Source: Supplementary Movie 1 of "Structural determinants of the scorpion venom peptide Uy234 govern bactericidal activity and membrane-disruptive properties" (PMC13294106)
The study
The authors test Uy234, an 18-residue peptide from the venom of the scorpion Urodacus yaschenkoi, and two modified versions of it on bacteria and on artificial lipid membranes.

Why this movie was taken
To follow in real time what happens to model membranes when Uy234 is present. There are no cells. The sample is giant unilamellar vesicles (GUVs) made by electroformation from one lipid, DOPC, which can give vesicles more than 20 µm across. They are filled with sucrose and sit in glucose on a BSA-coated glass chamber, seen by phase contrast in a single grey-scale panel. No dye is used: the sugar difference between inside and outside gives the vesicles their contrast, so contrast reports whether the two solutions remain separate. The results text gives 1 µM peptide; the methods give a local concentration of 10 µM. Moment of addition, frame interval and scale are not stated. The very bright patches and small black marks are not explained.

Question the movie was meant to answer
Does Uy234 change the contrast, shape or number of the vesicles, and does any change depend on vesicle size?

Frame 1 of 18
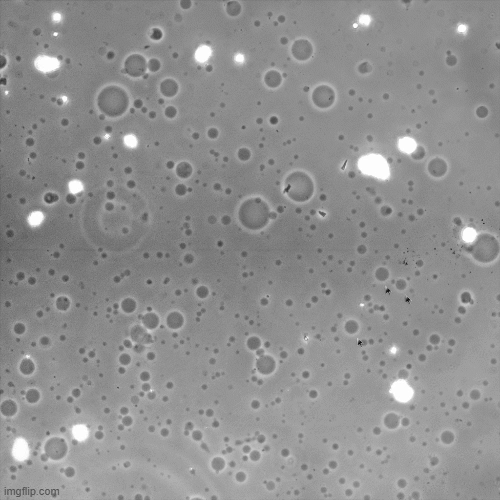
Each vesicle is a closed shell of DOPC, a neutral lipid that forms a fluid bilayer about 4 to 5 nm thick. Water crosses such a bilayer readily, but sucrose and glucose cross very slowly, so an intact membrane keeps sucrose inside and glucose outside. The denser sucrose sinks vesicles onto the chamber floor, and its higher refractive index makes their interiors dark with a bright halo. The experiment asks whether Uy234 breaks this barrier. Short venom peptides of this kind typically fold into amphipathic helices at membranes. Because DOPC carries no net charge and there are no proteins here, any binding would depend largely on hydrophobic insertion. Pores would let the sugars mix and fade the contrast while the shell survived, whereas bursting or dissolution would remove the vesicle itself.

At this moment most membranes are sealed: vesicles of widely differing size, a few large ones among hundreds of small ones, are round and dark, and the larger ones have clear halos. Some touch without having visibly merged. A large, pale ring left of centre could be a vesicle out of focus or one that has lost its sugar difference; one frame cannot decide. Peptide may already be present, so this is a starting state, not a proven untreated control.

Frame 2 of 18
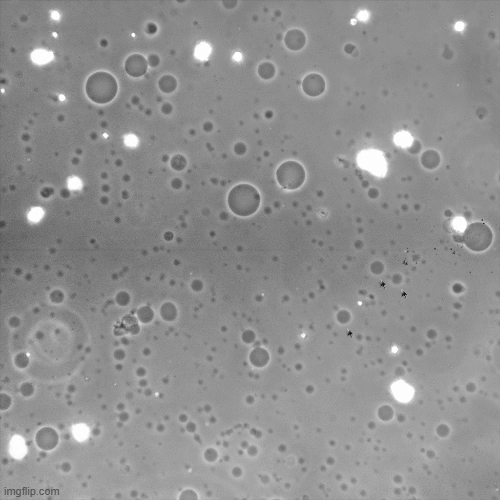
The largest DOPC membranes are still holding their sucrose in: the big vesicles keep their size, round outline and dark interior, and their edges are sharper than before. Open pores would have let glucose and sucrose mix and made these interiors paler, so there is no sign of bulk leakage in this size class yet. Most vesicles shift the same way, but by different amounts, which suggests slow flow over the floor.

Many small vesicles look paler. Large vesicles have higher equators, and a raised focal plane sharpens them while blurring small ones, so most of this general paling is focus. One vesicle toward the upper right is different: formerly crisp, it is now a faint shell with a dark dot on its edge, while vesicles of about its size elsewhere keep nearly full contrast through the same focus change. Its sugar difference is probably collapsing already, a first hint of selective membrane failure, although lifting off the floor could also dim it.

A pale ring now lies toward the lower left, and the small vesicles that the earlier ring seemed to enclose have stayed behind. If it is the same body, it moved across the general drift, so it is probably out of focus at another height rather than a settled vesicle that has leaked.

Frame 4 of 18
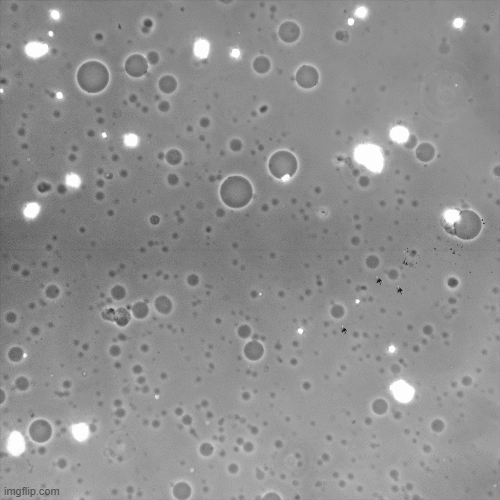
The largest DOPC membranes still hold their sugar difference, but one carries a particle on its rim. A dark splinter lay against this large central vesicle in frame 1, beside similar free splinters; it is a small speck at the lower rim in frame 2, then a compact bright patch in frames 3 and 4, moving with the vesicle. The same particle turning to the light explains this more simply than lipid newly gathered by Uy234, and another small particle elsewhere in the field changes brightness in the same way without a large vesicle attached. The vesicle keeps its diameter and dark interior, so the particle has not opened a lasting leak.

At the far right, a brighter body presses closer against a large vesicle, and the small vesicles beside it give way to crumpled grey material, consistent with membranes collapsing or being squeezed together. The big vesicle stays round.

Toward the upper right, the vesicle reduced to a faint shell in frame 2 is gone by frame 3, and a small budded one keeps losing contrast although focus no longer changes. Vesicles of similar size elsewhere stay dark, so a few membranes in this region are probably leaking or breaking already. Stage drift alone no longer fits: two upper-left vesicles stay put while their large neighbour moves away, pointing to flow with some vesicles adhering.

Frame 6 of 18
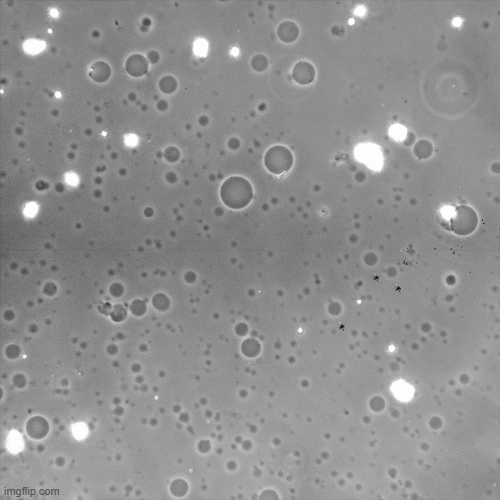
A large DOPC vesicle at the upper left appears to lose much of its membrane and contents yet reseal. In its place, a round vesicle about two-thirds as wide now carries a bright spot and dark specks on the rim; frame 5 repeats frame 4 with a pointer added, so this took one recorded step. If it is the same vesicle, it has lost over half its membrane area and roughly 70% of its volume. Water loss alone would leave surplus membrane, so lipid must have been shed or packed into the rim deposit. The interior stays dark, suggesting that sucrose escaped through a brief opening with little mixing. Uy234 pulling lipid from the bilayer could do this, but without the intermediate steps, rupture exposing an inner vesicle, or replacement by flow, remains possible.

A gentler failure starts elsewhere. A medium-sized vesicle near the top loses about a fifth of its contrast at constant diameter, and the lowest arrow-marked one about a tenth, while the other two marked vesicles hold theirs. Sugars are probably beginning to mix across these two membranes.

The central vesicle keeps its size and contrast while its rim particle turns from a bright patch into pale streaks, as a turning particle would. Other large vesicles and many small ones persist, which argues against a uniform effect within either size class.

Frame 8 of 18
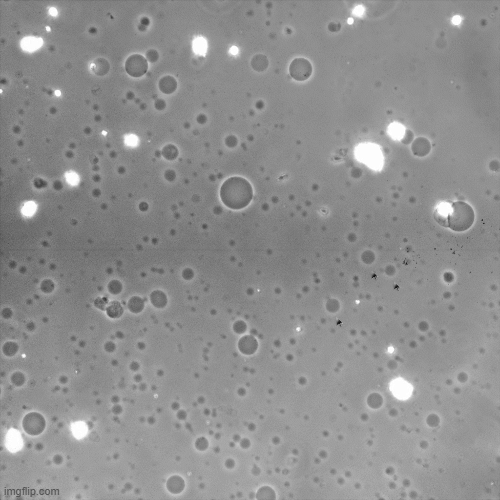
Large DOPC membranes are now failing outright. The central vesicle disappears within one recorded step, frame 7 being frame 6 again with a pointer at this vesicle, and only its rim particle is left where the rim was. Drift is unlikely, because its larger neighbour stays put and no matching vesicle appears nearby. Its bilayer probably opened a hole that never resealed, dispersing the sucrose and scattering the lipid. A second large vesicle near the top edge also vanishes. The small dark body at its place was already dimly visible against it beforehand, so it need not be collapsed lipid from the rupture.

The upper-left vesicle shrinks again and pales around its persistent bright spot, while its neighbour stays dark. Local leakage therefore fits better than focus, and the resealing proposed earlier was not lasting.

Graded leakage runs alongside these ruptures. The medium-sized vesicle near the top has now lost over 40% of its frame-4 contrast, and the lowest arrow-marked one about a fifth, with diameters unchanged, as expected if sugars exchange through small or brief openings.

Most small vesicles persist, but so does the largest one, so size alone does not decide survival. Uy234 building up membrane defects could explain these losses, though no untreated control is shown here.

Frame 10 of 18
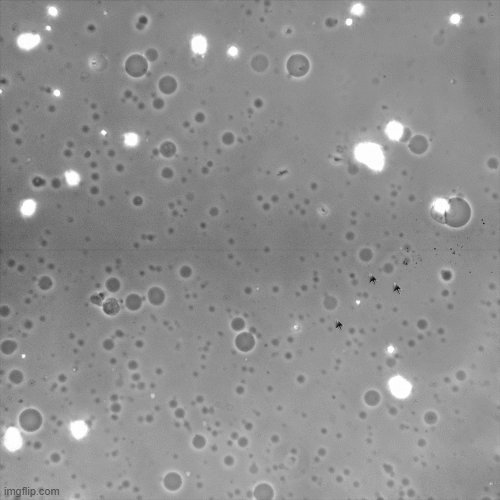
The largest DOPC vesicle, intact until now, is lost in a single recorded step. It has its full size and dark interior in frame 8, which frame 9 repeats with a pointer added, and is gone in frame 10. Neighbours move only slightly and no vesicle its size appears nearby, so rupture is likelier than drift. Its sucrose was not visibly leaking beforehand, which fits sudden opening of the bilayer rather than slow leakage through small pores. Uy234 may lower the cost of a membrane edge, so that a hole widens instead of closing; in other work, concentrated melittin, a bee venom peptide, opened large unstable pores in some neutral phosphatidylcholine vesicles (PMC3705284). With no obvious deposit beforehand and no scrap left, an attached particle or lipid clump is not required.

The upper-left vesicle takes a slower route: after shrinking and paling, it is now a faint outline around a grainy remnant, its sugar contrast nearly gone. The lowest arrow-marked vesicle is slower still and keeps its diameter, but its contrast has fallen to about half its frame-4 value.

The earlier use of the largest vesicle as evidence against size dependence no longer holds. Most small vesicles persist, but so do several large ones, including the far-right vesicle, so any size effect is only a tendency.

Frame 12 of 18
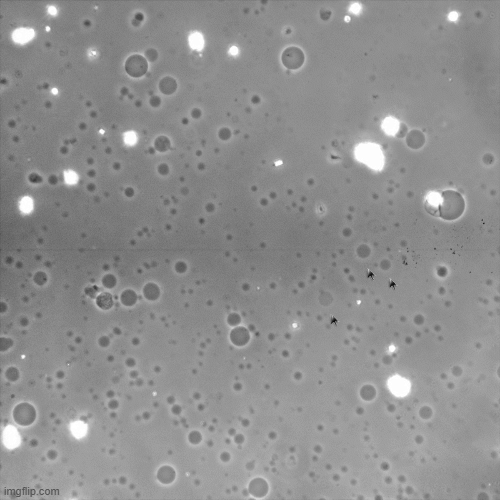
Graded leakage now separates into different outcomes. The lowest of the three arrow-marked vesicles pales step by step to a faint disc of unchanged diameter, keeping only about a quarter of its frame-4 contrast. A vesicle beside the large bright patch fades the same way and is still faintly visible in frame 12, so its shell has survived. Sucrose is probably leaving as glucose enters through small, repeatedly opening defects, consistent with Uy234 pores. Focus is an unlikely cause, because similar or smaller neighbours stay dark. The medium-sized vesicle near the top ends differently: in frame 11 it is still a clear disc with over a third of its earlier contrast, and in frame 12 nothing is left, not even a ring. Its half-emptied membrane has therefore probably ruptured, which suggests that a leaking bilayer can still fail abruptly.

The upper-left vesicle has finished leaking: its outline is gone, leaving a bright speck. The particle freed from the central vesicle flashes bright in frame 12, as it did on the rim in frames 3 and 4, which fits a turning particle rather than condensing lipid.

Neighbouring vesicles of similar size leak or stay sealed, so susceptibility varies beyond size. The other two marked vesicles keep most of their contrast.

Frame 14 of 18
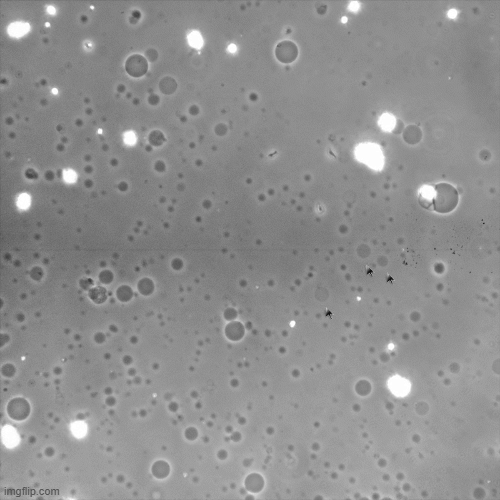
Graded leakage now spreads through the medium-sized DOPC vesicles. The two arrow-marked vesicles that had kept most of their contrast fade without obvious shrinkage, the larger to under half and the smaller to under two-thirds of their frame-8 values. So do one left of centre, one beside a large dark vesicle at the upper left and one at the lower right. Nearby vesicles stay dark, so a change of focus does not explain this. Sucrose and glucose are probably exchanging through small or short-lived defects, as Uy234 pores would allow. Differing onsets would fit chance pore formation or uneven peptide delivery.

The lowest marked vesicle is now a faint ring around an interior almost matching the bath: its sugars have nearly equalised while a closed-looking membrane survives. The vesicle beside the large bright patch likewise persists as a faint ring, so two shells have outlasted their sugar difference.

The particle freed from the central vesicle is dark and thin again by frame 13, as expected from a turning splinter. Several large vesicles and many small ones still hold sucrose, so leakage does not simply follow size.

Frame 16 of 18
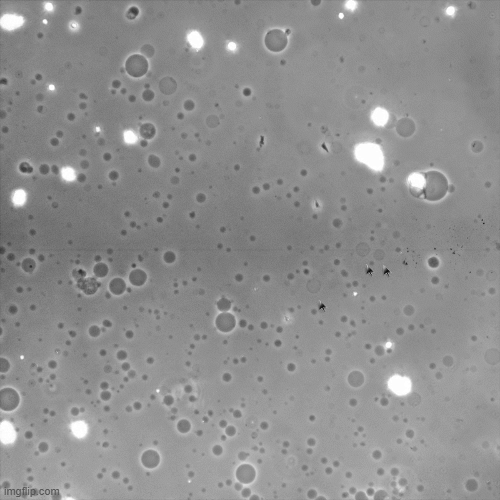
Sugar exchange has nearly run to completion in the arrow-marked DOPC vesicles, while their membranes survive. The upper two go from grey discs to faint rings of almost unchanged diameter, joining the lowest, whose thin outline persists. Frame 16 shows many small neighbours more sharply and still dark, so poorer focus cannot explain the paling. Everything also drifts about three times as far as in a usual step, so this step probably spans a longer time and the change need not be faster. Further vesicles fade, including one at the right and one left of the lower-right bright patch, which had held a steady contrast until frame 15 and then loses over a third of it.

Two faint rings lie left of the large bright patch. One stays beside the dark splinter there. The other travels with the drift but many times farther than its settled neighbours, as expected if an emptied shell, having lost its dense sucrose, lifts off the floor into faster flow.

At the left, a grainy vesicle that had been losing its round outline becomes a two-lobed granular clump, suggesting slow collapse or aggregation of membrane. The large vesicles followed here stay dark, as do many small ones. The small vesicles' regained sharpness suggests that some of their earlier fading was focus.

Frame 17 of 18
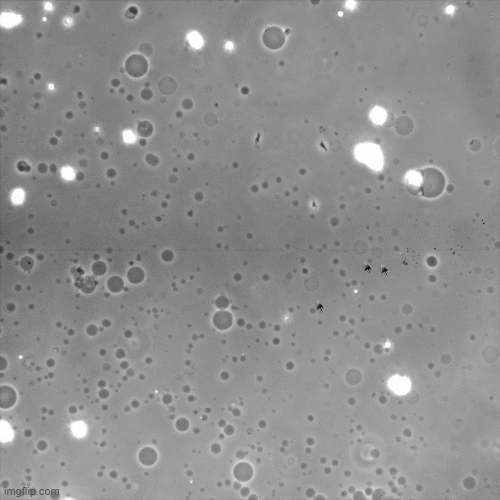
Selective leakage continues in at least one DOPC membrane. The vesicle left of the lower-right bright patch, which began paling in frame 16, loses about another third of its remaining contrast while keeping its diameter, so sugars are still crossing its bilayer. The three arrow-marked shells change little and persist as faint rings, with their sugars almost equalised. Their survival supports openings too small or too brief to destroy the bilayer, as Uy234 pores would be, although closed-looking shells cannot show whether pores remain open.

Left of the large bright patch, one faint ring keeps its place beside the dark splinter. The other has moved on along the general drift, several times farther than the settled vesicles around it, and is now very faint. That fits an emptied shell floating above the floor, where flow is faster, since a vesicle still full of dense sucrose would stay down.

The large vesicles followed here, including the far-right one pressed against the bright body, still hold sucrose, as do many small ones. Leakage therefore remains selective, with no simple size rule.

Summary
DOPC bilayers pass water readily but hold back sugars, so a vesicle stays dark only while it keeps sucrose in and glucose out. Frame numbers serve only as order: frames 5, 7, 9 and 18 repeat the preceding image with pointers added, and the step to frame 16 is probably about three times longer than its neighbours. Most membranes were sealed in frames 1–4, although a few toward the upper right were already failing. A large upper-left vesicle seemed to shrink and reseal by frame 6, but it paled and was only a faint remnant by frame 10. The central vesicle and another near the top vanished by frame 8, and the largest by frame 10, consistent with holes that widened instead of closing. A gentler route ran in parallel from about frame 6 and spread from frame 10: contrast faded while diameter held, so the sugars mixed across a surviving shell. The arrow-marked vesicles were faint rings by frames 14–17, and one emptied shell drifted off much faster than settled vesicles. The routes can join: a half-faded vesicle near the top vanished between frames 11 and 12. Small or brief openings, plausibly Uy234 pores, fit the gentler route. Many small and several large vesicles still held sucrose in frame 17.

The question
Partly. Contrast changed most clearly: individual medium-sized vesicles faded beside dark neighbours, which rules out focus as the main cause. Shape mostly stayed round until loss, apart from the upper-left vesicle's shrinkage (frame 6) and a grainy vesicle that became lobed (frame 16). Some large vesicles disappeared (frames 8 and 10). Dark small vesicles were about a fifth fewer in frame 16 than in frame 1, when focus was similar, most strongly at the upper right; but flow carried vesicles in and out and the focus match is imperfect, so total loss cannot be judged. Size gives only a tendency: several of the largest were lost abruptly, medium-sized ones often leaked, and many small ones persisted, with exceptions in every class. In the study's single-vesicle movies, one held at a pipette with Uy234 shrank while still dark and then vanished, whereas one with the variant Uy234-A stayed whole; neither is an untreated control. Without one, or a known time of addition, Uy234 cannot be proven as the cause.

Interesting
First, many small vesicles stayed dark while larger ones leaked. With equal permeability everywhere, small vesicles should empty first, so defects may be rare events, likelier on larger membranes. Hidden multilamellar walls, or peptide arriving unevenly, are alternatives. Confidence is moderate; test by tracking contrast against diameter and position, with a lamellarity dye and a buffer-only control.

Second, two neighbouring upper-left vesicles stayed in place throughout, apparently stuck to the floor, yet one leaked while the larger stayed sealed. Adhesion alone therefore does not set susceptibility. The observation is firm, but with only two vesicles the inference is weak; micropipettes could set membrane tension while labelled Uy234 measures binding.

Third, the scrap left by the central vesicle is probably the splinter already on its rim in frame 1. It turned bright on the rim (frames 3 and 4) and again when free (frame 12), and another small particle flickered similarly, so rotation fits better than lipid gathering. Whether such particles trigger rupture is open, because the largest vesicle broke without a visible one. Labelled lipid and labelled peptide would show what they contain.

